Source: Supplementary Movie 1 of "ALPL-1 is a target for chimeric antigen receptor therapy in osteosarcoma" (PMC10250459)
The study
The authors build two chimeric antigen receptors (CARs), OSCAR-1 and OSCAR-3, from two antibodies that bind osteosarcoma cells, put them into human T cells from healthy donors, and test how these T cells respond to tumour cells in culture and in mice.

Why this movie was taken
It is one of three matching calcium movies: mock T cells (this one, the control without an OSCAR), OSCAR-1 T cells and OSCAR-3 T cells. Human OSA osteosarcoma cells were seeded on an Ibidi slide the day before; T cells loaded with the calcium dye Fura-2 AM were added just before recording. T cell calcium, measured as the 350/380 nm excitation ratio, is colour-coded from blue (low) to red (high). The text does not say what the grey shows; it is probably the layer of OSA cells. Single panel. Images were taken every 20 s for 80 cycles, about 27 min (the file has 83 frames). No clock is printed; a 50 µm scale bar is mentioned but not visible in the frames checked.

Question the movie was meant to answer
What happens to calcium in mock T cells over time after they are added to the OSA cells?

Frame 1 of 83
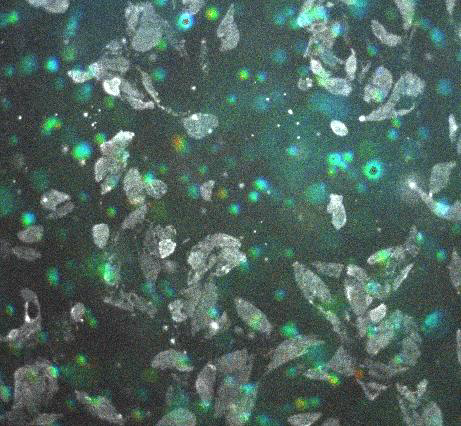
Two cell populations are meeting here: adherent OSA osteosarcoma cells, probably the grey, spread and spindle-shaped cells in a patchy layer, and small, round human T cells carrying Fura-2. When a T cell's receptor engages its target, Lck and ZAP-70 signalling normally activates PLCγ1. The IP3 this produces empties calcium from the ER, and STIM1 then opens ORAI1 channels in the plasma membrane, so cytosolic calcium rises within seconds to minutes and can drive NFAT and killing. A CAR feeds into the same pathway through its CD3ζ tail. These mock cells have no OSCAR but should keep their native receptors, so the movie tests how much calcium signalling comes from contact, handling or occasional alloreactivity alone.

At the start, most T cells sit at low to intermediate ratios, consistent with resting calcium. A few read higher, some with no tumour cell beside them; these could be spontaneously active, stressed by loading or dying, and in the faintest cells the ratio is unreliable. Many T cells are blurred, probably because they are still sinking through the medium, while others already overlie or adjoin OSA cells. Overlap alone does not prove contact, and one frame cannot separate a steady level from a transient.

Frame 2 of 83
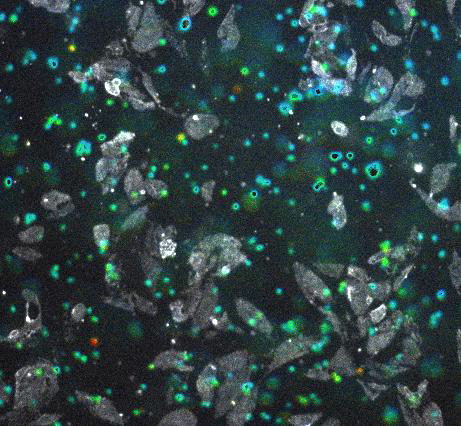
The mock T cells are settling onto the OSA layer, and this first wave of landing does not trigger a general calcium rise. Within about 20 s many blurred T cells have become compact, sharp discs and the haze above the layer has thinned, a plausible pace for lymphocytes sinking at a micrometre or two per second. The OSA cells, which hold their positions, also look slightly crisper, so refocusing may contribute.

Most T cells now lying on or beside OSA cells still read low to intermediate, as do those on bare substrate. Store release after receptor engagement can begin within seconds, but stable contacts may need longer, so this is an early baseline. The few high-ratio cells are scattered; one beside the lower OSA cells seems to stay high in both frames, fitting stress or damage as well as signalling. The black centres of some bright cells probably mark saturated pixels without a valid ratio, not calcium-free interiors.

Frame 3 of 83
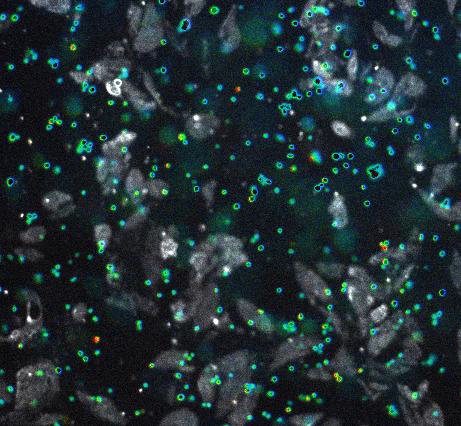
More mock T cells are reaching the layer, still without a general calcium rise: about 40 s in, most readable cells on or beside OSA cells, and on bare substrate, remain low to intermediate. New discs have appeared among the tumour cells while others are still blurred above them, so settling continues. Refocusing contributes too, because the OSA cells have softened as the T cells sharpened.

One small group touching the lower-right OSA cluster has moved from an intermediate to a high ratio. This could be a contact-triggered rise through native receptors, a spontaneous transient or membrane damage; its duration should help separate these. The isolated high cell at lower left stays high without an obvious tumour partner, so contact is not required.

Many more T cells now have black centres, as expected if sharper focus saturates more pixels. Only their rims can be read, and a cell drifting between the two excitations can look falsely high on one side.

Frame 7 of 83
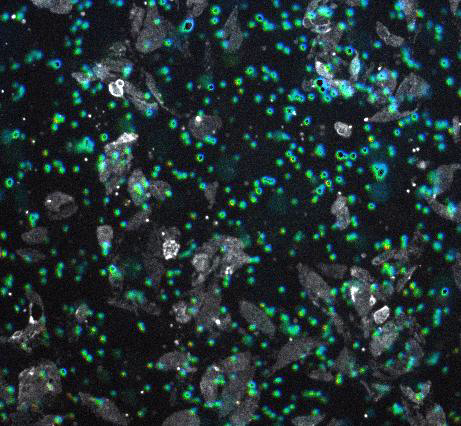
The mock T cells have now settled densely over the OSA layer and the bare substrate between, and after about two minutes most still hold low to intermediate calcium. Landing near tumour cells is therefore not setting off a shared response. The haze of sinking cells is nearly gone, although a few blurred cells still hang above the layer. In the last two frames nearly all T cells are two-toned with the raised edge on the same side, which a shift between the two excitations would produce, so the edges are not evidence of rising calcium.

The high group at the lower-right OSA cluster falls back toward intermediate over about a minute. The isolated high cell at lower left stays in view but also falls to an intermediate ratio. Another T cell on open substrate turns high, then declines over the next 40 s. If these are the same cells throughout, brief rises fit calcium release followed by SERCA and PMCA clearance better than lasting membrane damage, weakening that explanation for them. Rises without an obvious tumour partner favour spontaneous or handling-related transients, though weak native-receptor signalling remains possible.

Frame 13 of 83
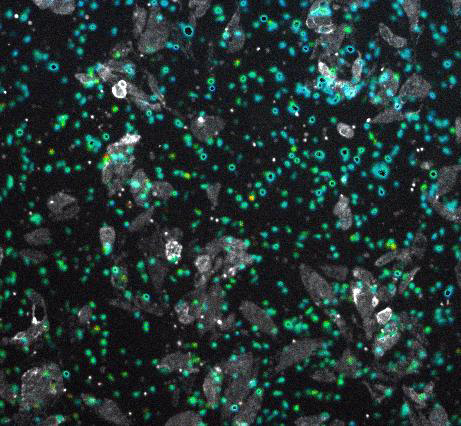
The mock T cells have nearly finished settling, and about four minutes in most hold a steady low-to-intermediate calcium ratio, whether they lie on OSA cells or bare substrate. The last heavy blur clears early in this interval and only a few cells still arrive, so most have now had minutes near tumour cells without a shared rise.

The two-toned edges seen at about two minutes vanish within one 20 s step in nearly all cells. They had all faced the same way, so the two excitation images were probably slightly displaced, and the faint rises read from cell edges in such frames deserve less confidence.

Against this steadier baseline no T cell reaches a strongly high ratio. A T cell at the edge of the left OSA cluster becomes clearly raised in the last 20–40 s, and a small group beside the lower-right OSA cells stays moderately raised. Native-receptor signalling could explain these, but a cell on bare substrate is also moderately raised, so spontaneous store release or stress remains plausible.

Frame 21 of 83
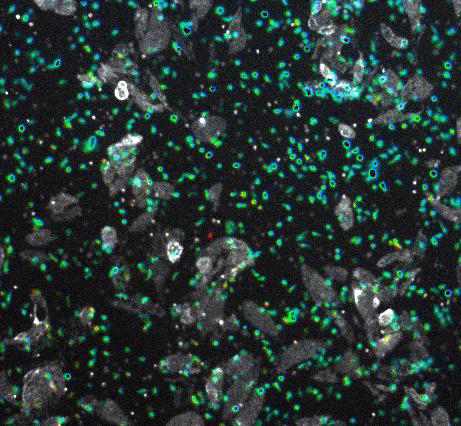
The mock T cells are now spreading and polarising, probably beginning to crawl, while most keep low-to-intermediate calcium. On bare substrate the clearly elongated share roughly doubles, from about a tenth at four minutes to over a fifth by about 6 min 20 s. This shape change probably reflects Rac-driven actin protrusion at the front and myosin contraction at the rear, as in other T cells, so the quiet calcium is unlikely to mean most cells are inert.

Close proximity still does not produce a general calcium response: the crowded T cells around the upper-right OSA cluster stay low throughout. The strongest rises are single cells touching tumour cells. One in the central OSA cluster turns high at 5 min 40 s to 6 min and then falls back to moderate; another beside the upper-right OSA cells rises and falls within about a minute. Both fit store release, perhaps through weak native-receptor signalling.

A small cell just outside the central cluster is different. It first appears as a faint, blurred, already high spot at about 5 min 40 s and comes into focus by 6 min 40 s still high, so it probably sank in with its calcium already raised. Contact need not have triggered it; stress or damage is likelier. Two-toned T cell edges in the last frame reflect a shift between excitations, not local calcium signals.

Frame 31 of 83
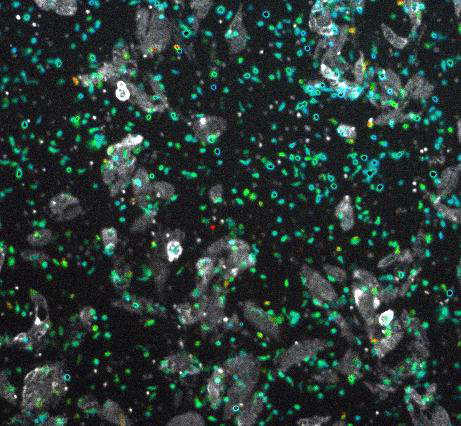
The mock T cells keep changing shape and moving short distances among the nearly stationary OSA cells, and at 10 min they still show no shared calcium rise. Elongated T cells on bare substrate rearrange between frames, supporting active motility. A T cell beside a small, compact OSA cell at upper right moves onto it within about a minute and stays low to intermediate, so close apposition alone does not trigger a lasting response.

Some T cells in contact with OSA cells instead fire repeatedly at one spot. The T cell in the central OSA cluster is raised again at 7 min 40 s, peaks at 8 min 20 s and fades over the next 40 s. A T cell at the near tip of the upper-right spindle-shaped OSA cell is strongly high at 8 min, low again within 40 s, and high once more at 9 min 40 s. Return to the same place suggests single cells cycling between store release and clearance, as weak native-receptor signalling could cause. The small cell just outside the central cluster differs: it stays high for over three minutes, favouring sustained calcium entry, perhaps through a damaged membrane.

T cells at upper right read lower even away from tumour cells, so uneven illumination may exaggerate the quietness I stressed for that cluster.

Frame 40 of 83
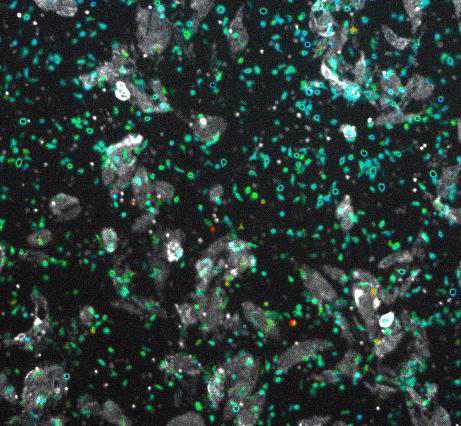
The mock T cells keep moving and gathering on OSA cells without a shared calcium response, up to 13 min. Low-ratio T cell signal comes to cover more of the compact upper-right OSA cell and of the spindle-shaped one above it, and neither spot turns persistently high. Integrin-based adhesion probably brings these cells together without enough receptor engagement to sustain ORAI1 entry.

The T cell in the central OSA cluster fires again without leaving its place: it is raised around 10 min 20 s, strongly high at 11 min 40 s to 12 min, and lower again by 13 min. Rises minutes apart at one fixed spot fit repeated store release in a single cell, possibly driven by weak native-receptor signalling. T cell signal over the OSA cell just right of that cluster also becomes moderately raised from about 10 to 11 min and stays so. A T cell near the lower-central OSA cells but apparently on bare substrate turns strongly high only in the last 20–40 s, so its duration is unknown. The small cell outside the central cluster has now stayed high for over six minutes without visible crawling, strengthening the case for damage over productive signalling.

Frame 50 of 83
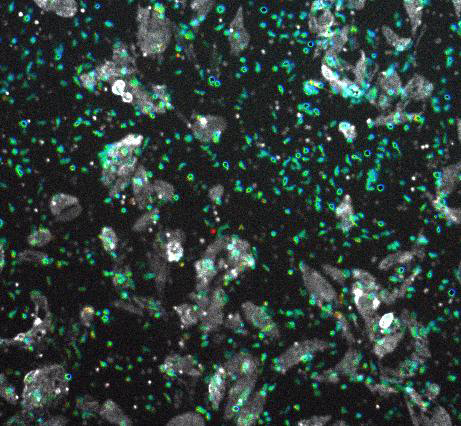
The mock T cells keep moving over a nearly fixed OSA layer, and by 16 min 20 s they still give only scattered calcium rises, as expected if few native receptors engage strongly. T cells on bare substrate elongate and regroup; the low-ratio signal on the compact upper-right OSA cell recedes, so the gathering I described there was probably a loose, reversible association.

The T cell in the central OSA cluster is strongly high again at 14 min 20 s and falls by about 15 min 40 s, and a T cell at the margin of the upper-right cluster peaks for one frame at 14 min. The T cell near the lower-central OSA cells that was strongly high at 13 min returns to intermediate within 40 s, consistent with a brief store release. Signal over the OSA cell just right of the central cluster stays moderately raised and fluctuates. The non-crawling cell above that cluster stays high, now for nearly ten minutes, still favouring damage.

In the upper-left OSA group, the larger of two bright rounded bodies elongates and pinches into two joined by a narrow bridge between about 13 min 40 s and 15 min 40 s, probably cytokinesis. Two-toned T cell edges at 15 min and at the end are misregistration.

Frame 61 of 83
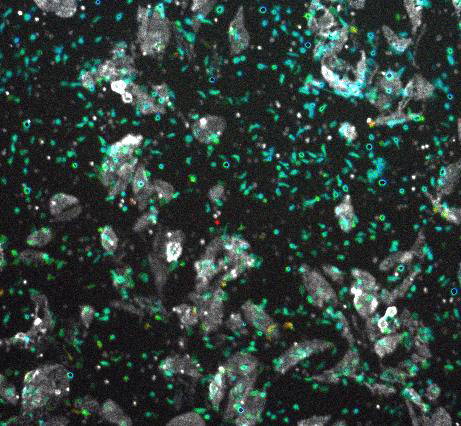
The mock T cells keep moving among the OSA cells, and at 20 min their calcium is still mostly low to intermediate, with only scattered, mostly brief rises. Most of the clear ones are at tumour cells: the T cell in the central OSA cluster peaks again at 17 min 20 s, one at the margin of the right-central OSA cell is strongly high at 17 min 40 s but falls within 20 s, another beside the small, compact OSA cell fades within 40 s, and the tip of the spindle-shaped OSA cell is high again at 19 min 40 s. Repeated store release and rapid clearance fit these, so weak native-receptor signalling in a few cells remains possible. Signal over the OSA cell right of the central cluster stays raised, with fluctuations.

The persistently high cell has moved about one cell width while another T cell crawls against it, so I overstated its immobility; pushing or slow crawling is possible, weakening the case for damage.

In the lower-right OSA group, a bright rounded cell elongates, furrows at about 17 min 40 s and becomes two bodies joined by a thin bridge by 20 min. One furrow and two similar bodies fit cytokinesis better than blebbing. The adjacent T cell signal stays low to intermediate, giving no calcium evidence of T cell attack.

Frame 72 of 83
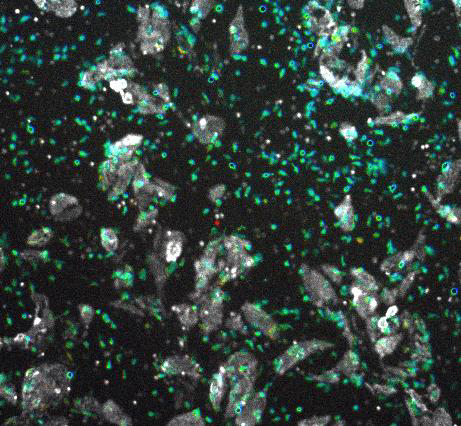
The mock T cells stay mostly low to intermediate in calcium at 23 min 40 s and move only short distances, while one OSA cell at the upper right abruptly changes shape. It loses its thin processes toward the spindle-shaped neighbour within a single 20 s step, by 20 min 40 s, as a dense, lobed mass forms where they joined it and rounds up by 21 min 20 s, then persists. This probably reflects actomyosin contraction with weakened adhesion, perhaps of a slender cell lying over the spread one, which itself stays flat; early death or blebbing could also explain it. A T cell was at the base of the processes before they retracted, but with a low ratio. Another just beyond is moderately raised only after the retraction, giving little calcium evidence for an attack.

Other rises stay isolated. One over the lower-central OSA cells peaks near 22 min 20 s and fades within 40 s, fitting store release and clearance, and the site in the central OSA cluster is high again at 22 min 40 s. Signal right of the central cluster is repeatedly raised, keeping weak receptor signalling possible. The persistently high cell stays put, so damage remains plausible. Two-toned edges across all T cells at 21 min 20 s are misregistration, not a synchronous response.

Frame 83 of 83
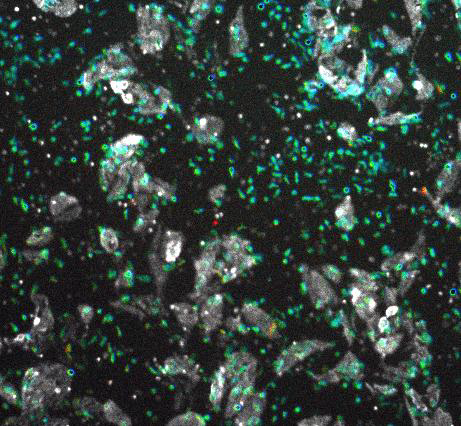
The mock T cells finish the movie still elongating and shifting, with calcium mostly low to intermediate. After 27 min 20 s among OSA cells, contact and native receptors have produced no shared or spreading response. T cells on bare substrate keep regrouping, so this quiet state is compatible with active motility.

The exceptions remain local and mostly touch OSA cells. At the upper-right spindle-shaped OSA cell, a T cell at one tip is moderately raised near 25 min, and one at the other tip is strongly high at 25 min 40 s and near baseline 20 s later. A T cell at the margin of the upper-right cluster is high at 24 min and again at 26 min. Signal right of the central cluster rises near 25 min 20 s, weakens, then rises again at the end. Where the same T cell is involved, alternating store release, ORAI1 entry and clearance could explain this, as in calcium oscillations of other T cells, but successive cells are possible. New high cells beside right-hand OSA cells in the last 20–40 s appear too late to judge.

The persistently high cell never recovers, favouring damage. The upper-right OSA cell's bright mass stays rounded without further collapse, weakening early death. Only the OSCAR movies can show what the CAR adds.

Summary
Mock T cells keep their native receptors but carry no OSCAR, so strong target engagement should still raise calcium through PLCγ1, store release and ORAI1 entry. They sink onto the OSA layer mostly during the first two minutes and have nearly finished settling by about four. By 6 min 40 s over a fifth of those on bare substrate are clearly elongated, and they keep changing shape and shifting until the end at 27 min 20 s, probably through actin protrusion and myosin contraction. Movement is short-range: of the cells that could be followed, most travel less than a cell width in three minutes. Their calcium stays mostly low to intermediate, on OSA cells and on bare substrate alike. Scattered T cells rise and fall within about 20–60 s, fitting store release and clearance, and a few at OSA cells do so repeatedly at the same spot. One small cell above the central OSA cluster arrives already high at about 6 min and stays high to the end, more like damage than a contact response. Most OSA cells keep their places and spread shape. A few bright ones pinch in two or round up, without a matching T cell calcium rise.

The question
After being added to OSA cells, mock T cells show no shared or spreading calcium rise over 27 min. At any time only about 1% of readable T cells are clearly high. By the same measure the share reaches about 10% with OSCAR-1 and 8–13% with OSCAR-3, though OSCAR-3 declines late; this assumes the three movies share a colour scale. The typical ratio creeps up slightly in the first ten minutes, but on and off OSA cells alike and in the OSCAR movies too, so it is not a sign of contact. The movie answers the question clearly for the population. It answers only partly for single cells, because moving cells cannot be followed reliably at 20 s steps, overlap does not prove contact, uneven illumination affects ratios, and in several frames the two excitation images are displaced, giving every T cell a falsely high edge.

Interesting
First, the brief strong rises are not evenly spread. About three quarters of the spots where they occur lie within about a cell width of an OSA cell, against just under half of all T cells. A T cell in the central cluster has at least six strong rises between 5 min 40 s and 22 min 40 s, two to five minutes apart, and others recur at the upper-right cluster and at the tip of a spindle-shaped OSA cell. Weak native-receptor signalling, perhaps alloreactive, could explain this; I am fairly confident of the repeats, less of the cause. Repetition could matter, because in a T cell line one calcium rise was too little for NFAT activity but a second was enough (PMC9942117). MHC blockade or Lck inhibition would test it.

Second, T cells on bare substrate stay motile while their calcium is low to intermediate. In thymocytes, receptor engagement raises calcium and arrests migration (PMC3660248), so low calcium here fits the lack of a stop signal. I am fairly sure of the association, but not the cause. Tracking speed and ratio per cell would test it.

Third, two bright rounded OSA bodies, one upper left from about 14 min and one lower right from about 17 min 40 s, each furrow once and become two bodies joined by a narrow bridge. That probably is cytokinesis, with moderate confidence; blebbing is less likely. The grey OSA signal also brightens by more than half in all three movies, so bright bodies alone are not evidence of killing. DNA and annexin V dyes, with OSA-only controls, would distinguish division from death.

